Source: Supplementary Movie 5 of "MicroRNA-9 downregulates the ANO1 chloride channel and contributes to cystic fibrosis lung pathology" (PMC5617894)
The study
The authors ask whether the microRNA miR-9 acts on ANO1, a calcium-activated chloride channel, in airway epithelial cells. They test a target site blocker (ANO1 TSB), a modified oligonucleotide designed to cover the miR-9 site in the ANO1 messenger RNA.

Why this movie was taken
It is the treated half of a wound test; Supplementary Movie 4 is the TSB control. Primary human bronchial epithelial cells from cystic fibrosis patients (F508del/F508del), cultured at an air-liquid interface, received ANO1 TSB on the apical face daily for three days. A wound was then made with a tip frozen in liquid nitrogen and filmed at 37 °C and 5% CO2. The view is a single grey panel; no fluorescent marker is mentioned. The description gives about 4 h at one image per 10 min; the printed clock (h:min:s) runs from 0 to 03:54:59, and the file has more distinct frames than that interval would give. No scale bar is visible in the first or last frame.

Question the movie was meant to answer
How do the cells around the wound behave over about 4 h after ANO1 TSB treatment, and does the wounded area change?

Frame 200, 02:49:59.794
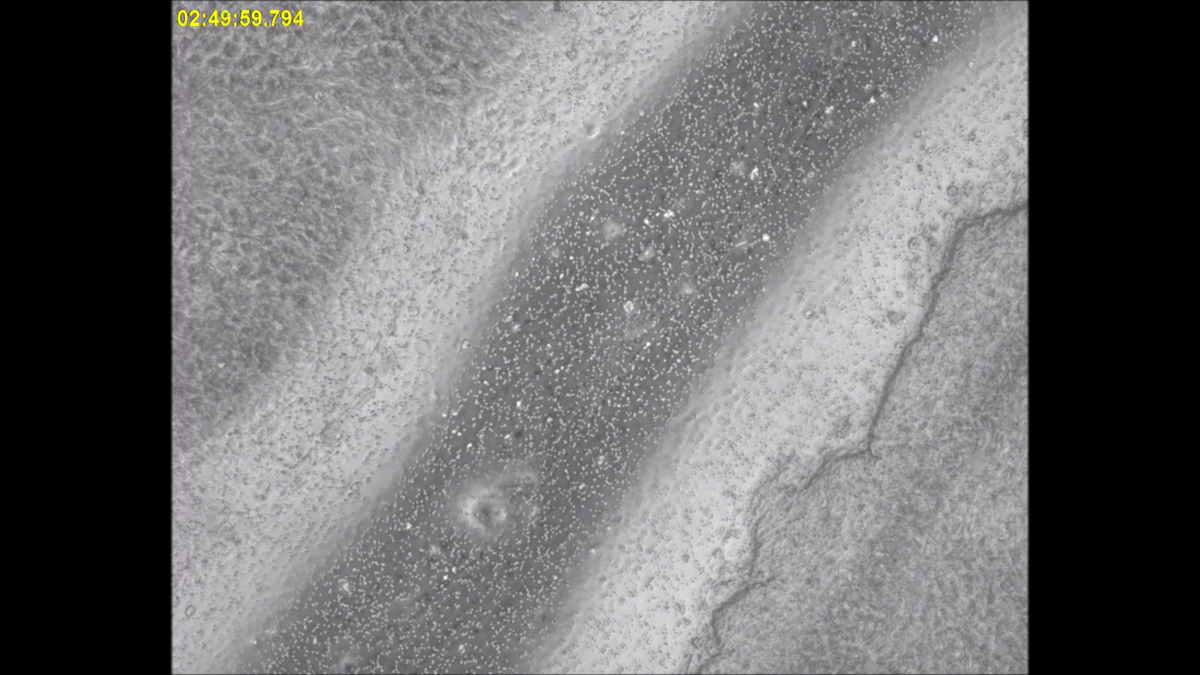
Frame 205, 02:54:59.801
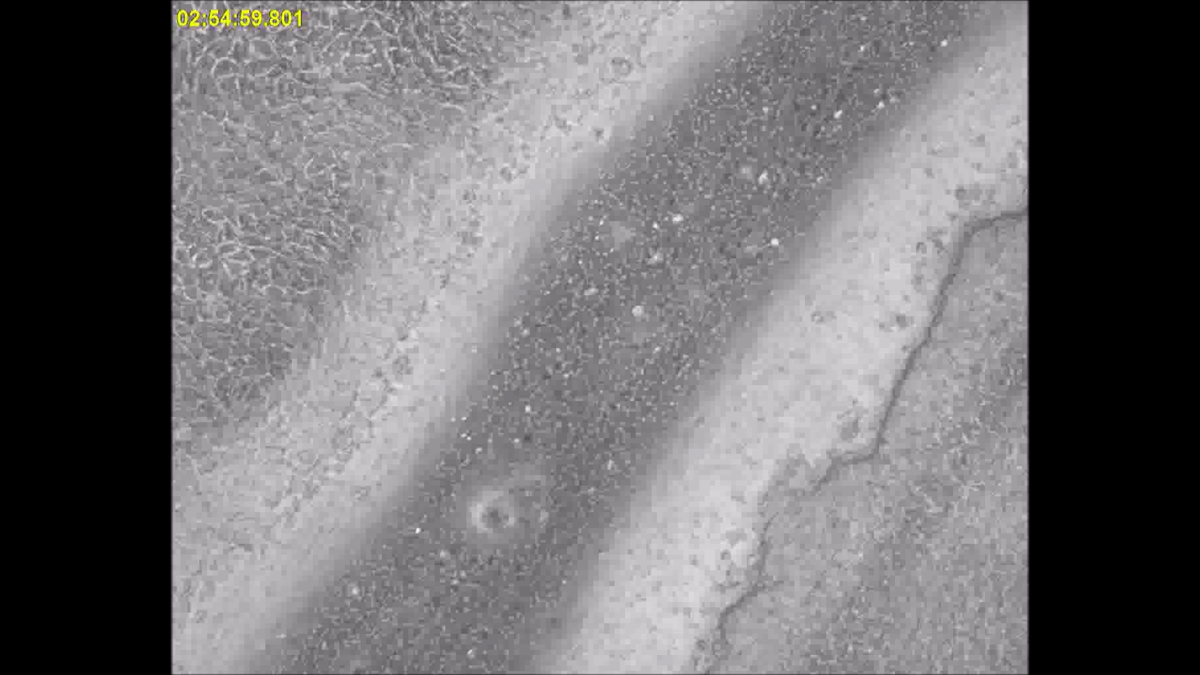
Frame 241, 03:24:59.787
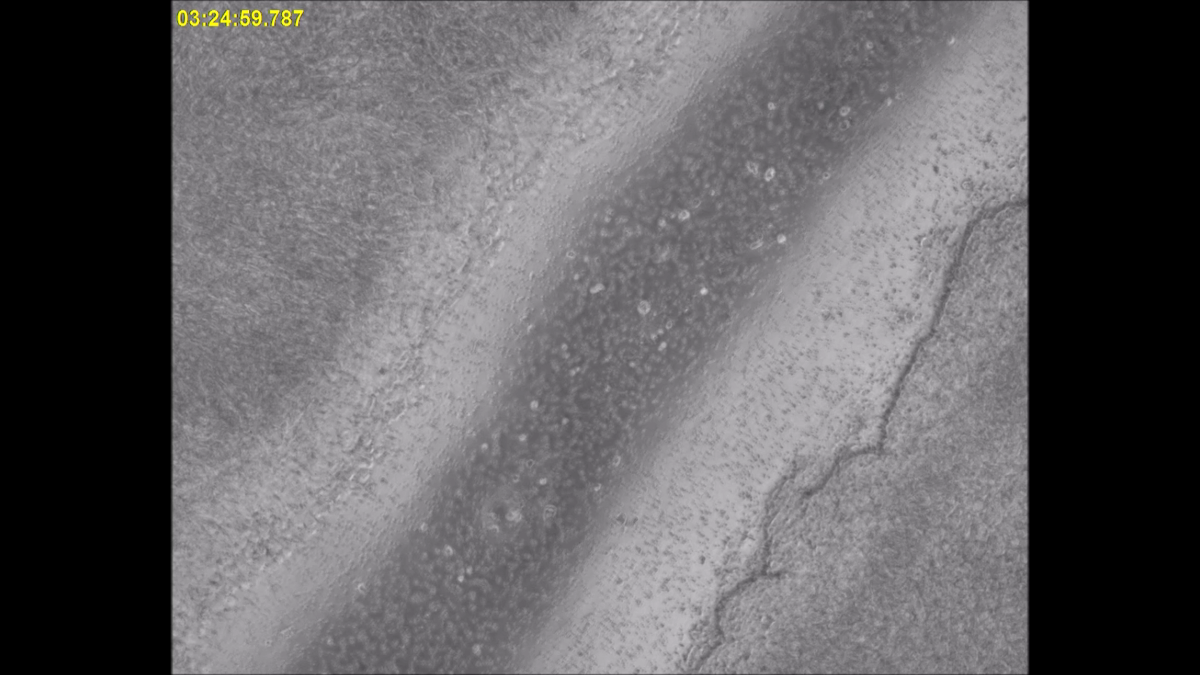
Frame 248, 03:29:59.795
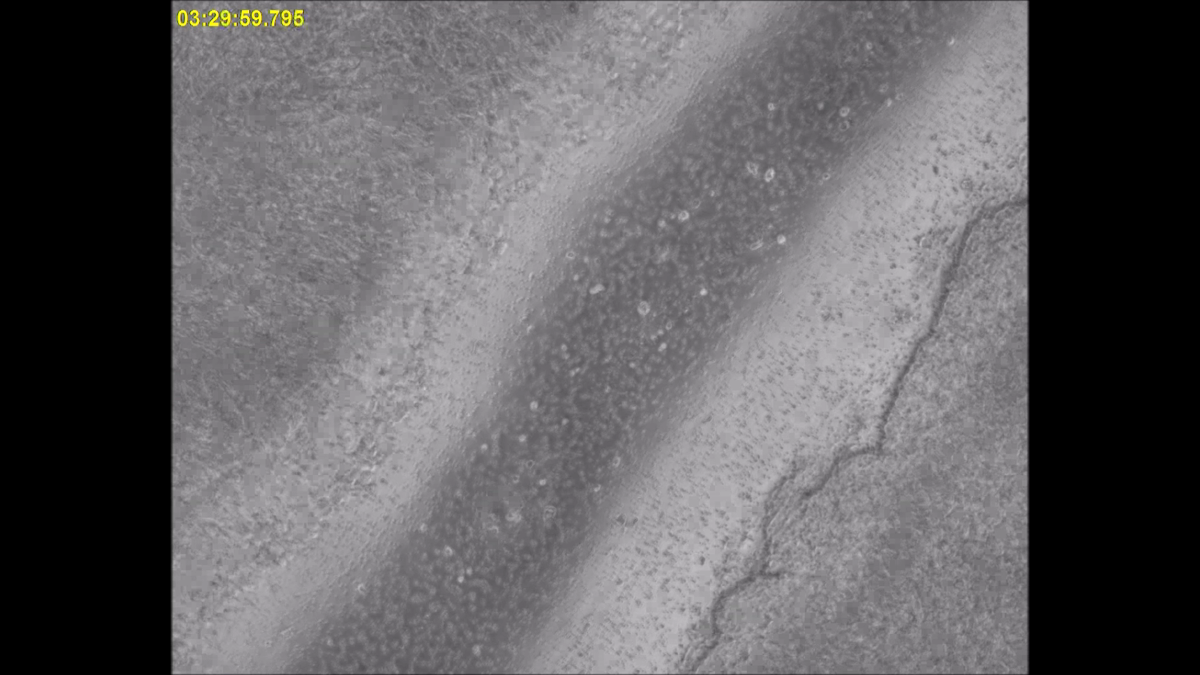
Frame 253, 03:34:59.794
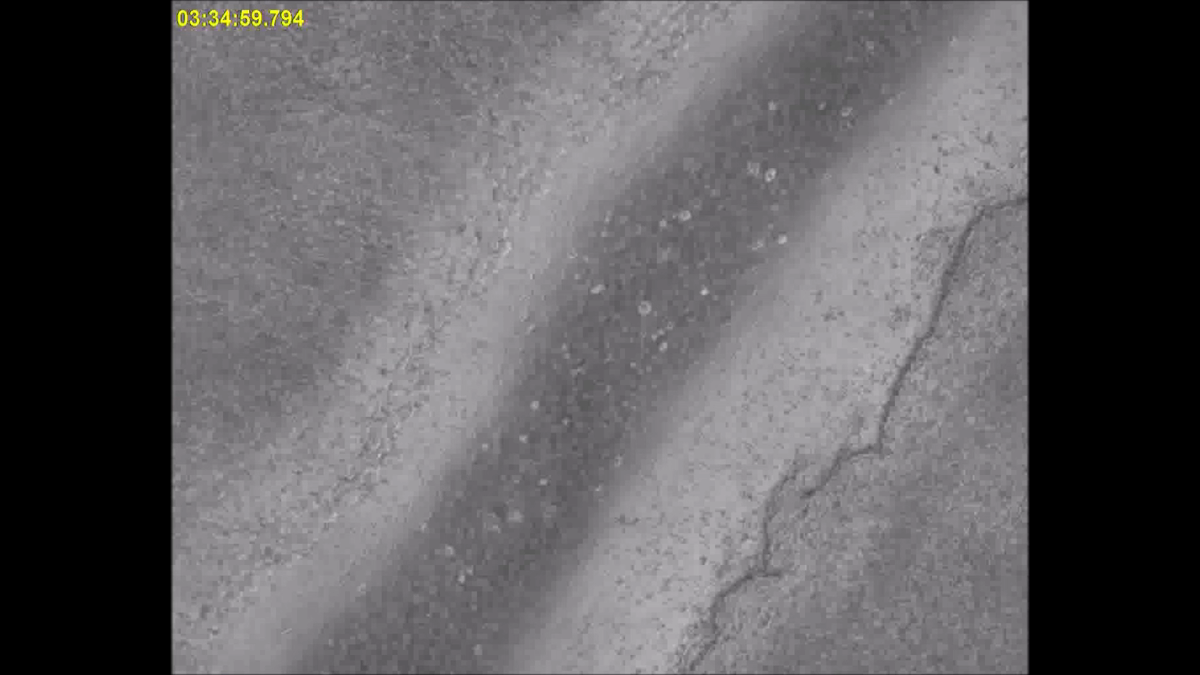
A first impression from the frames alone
The halo around a fixed object on the wound floor collapses in about 15–20 minutes, as a deepening liquid film might cause. The notes use this structure only as a landmark. It is a bright dome or ring with a dark core and stays conspicuous from 0 h to about 03:15. From about 01:55–02:10 it also shows a faint side extension. It fades at 03:20 and 03:25, and by 03:30–03:35 only a small remnant is left, while nearby floor specks remain. It survived the earlier large focus changes (01:49 to 01:54, and 02:49 to 02:54), so focus alone is a weak explanation, although focus also shifts near 03:05–03:15. Inference: debris or a filter bump poking through a thin liquid film makes a curved meniscus that acts as a lens, and the halo disappears when liquid covers the object. If so, it marks local fluid depth in a wound whose epithelium was treated to raise a chloride channel. Fluid leaking up through the open pores, condensation, collapse of a bubble under the filter or detachment of debris are equally possible.

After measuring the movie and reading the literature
A halo in the wound fades away
In one wound, the bright halo around one speck on the floor faded over about half an hour, probably because the thin liquid over it changed shape while focus also drifted; nothing links it to the drug, and a similar halo in the untreated control also weakened.

What is missing comes first: there is no focus series and no measure of liquid depth, so why the halo fades cannot be proved here.

That it fades is clear, for 1 of 1 halo in this movie. Its excess brightness stays between 0.108 and 0.148 for 3 h 10 min, then falls to about 0.065 by 03:40; bare floor sites late in the movie stay at 0.03 or less. The fade takes 30-40 min, longer than the first reader thought. The dark core and side speck stay in place, so the object did not leave; its glow did.

What makes the glow? The filter pores give a lead. In the dark central strip they shine, and in the bright side bands they are dark. As the left border moved inward, 48 of 68 pores that had been bright turned dark, against about 1% of 352 in the strip centre. A sloped liquid surface does this in phase contrast: it bends light off the phase ring and the image turns to brightfield (PMC10082838). I infer that liquid climbs the wound walls and any object that sticks up. For the halo itself the proof is thin: its pores are less bright, but do not clearly invert.

Why did it go? Between 02:50 and 03:00 the whole field jumps and creeps back. The picture then dims and the dark strip narrows by 76 px in an hour, after 36 px in nearly three hours. In that hour the strip's borders move about 48 and 33 px, while tissue patches move only 5-19 px. A bumped insert and slowly rearranging liquid fit best, at about even odds.

Focus is the main rival. It worsens at the same time, with a blur not seen earlier. Earlier focus losses, and digital blurring, did not remove the halo, but neither copies this defocus. In the control, a similar halo also weakens (0.36 to 0.085) as focus worsens, with no late jump. That counts against a special event and against the drug. With one treated and one control movie, nothing ties the fade to ANO1.

The paper's text, Fig. 5e and supplements do not mention it. One caution follows: Fig. 5e draws wound edges along a similar dark/bright border. If that border is partly liquid, widths read from it may not be cell movement alone. Thin cells over the pores remain possible, and before 02:50 the left border kept pace with tissue, so this needs a stain for cells.

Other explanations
1. Focus drift as main cause, about 30%. For: pore contrast falls with the halo here and in the control; late blur has a shape not seen earlier. Against: earlier low pore contrast (0.09-0.13) left the excess at 0.114-0.127; digital blur of sigma 4 leaves 0.114 and sigma 10 leaves 0.094, against 0.061-0.067. Blur is not true phase-contrast defocus and the other side of focus was not sampled earlier, so not excluded.
2. Bubble under the filter, about 10%. For: the halo's own pores do not clearly invert. Against: pores and debris remain visible there. No test available.
3. Debris detaching, under 3%: 1 of 1 remnant stays.
4. Secretion raised by ANO1 TSB as main cause, about 5%. Against: 1 treated and 1 control movie, halo weakening, band narrowing (246 to 182 px) and contrast loss (1.04 to 0.78) also in control.
5. Thin cells covering pores, instead of liquid, making the bright bands: about 15% for the bands. For: before 02:50 the left border (about 38 px) and left sheet patches (28-33 px) advance similarly. Against: smooth borders, and borders outrun tissue afterwards; the right border hardly moved before 02:50 while the sheet did.

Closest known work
Nearest opened: PMC10082838: curved medium shifts the annulus and phase contrast becomes brightfield; same optics, but in plate wells, static, no debris or wound. PMC12701019 (opened): liquid layer imaging in CF cultures at the centre 'to avoid meniscus effects'; no wound or halo. Search abstracts only: PMC11972447 (same effect), PMC9317764 (meniscus draws a dark annulus on drops). Left as new: only one fading halo around debris in a wounded airway culture, with cause inferred.

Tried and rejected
Against my reading: pores inside the halo do not clearly invert; the control halo, first measured with one reference as 1.70 to 1.37, falls further with references on both sides, 0.36 to 0.085; focus falls in step in both movies; before 02:50 the left border keeps pace with the left sheet. Dropped measures: plain halo standard deviation and ring/floor ratio with a box invaded by the band. Floor mean brightness was replaced by corner means for the same reason. Sheet patches lie inside the tissue, not at its very edge. Three further searches found no direct match.

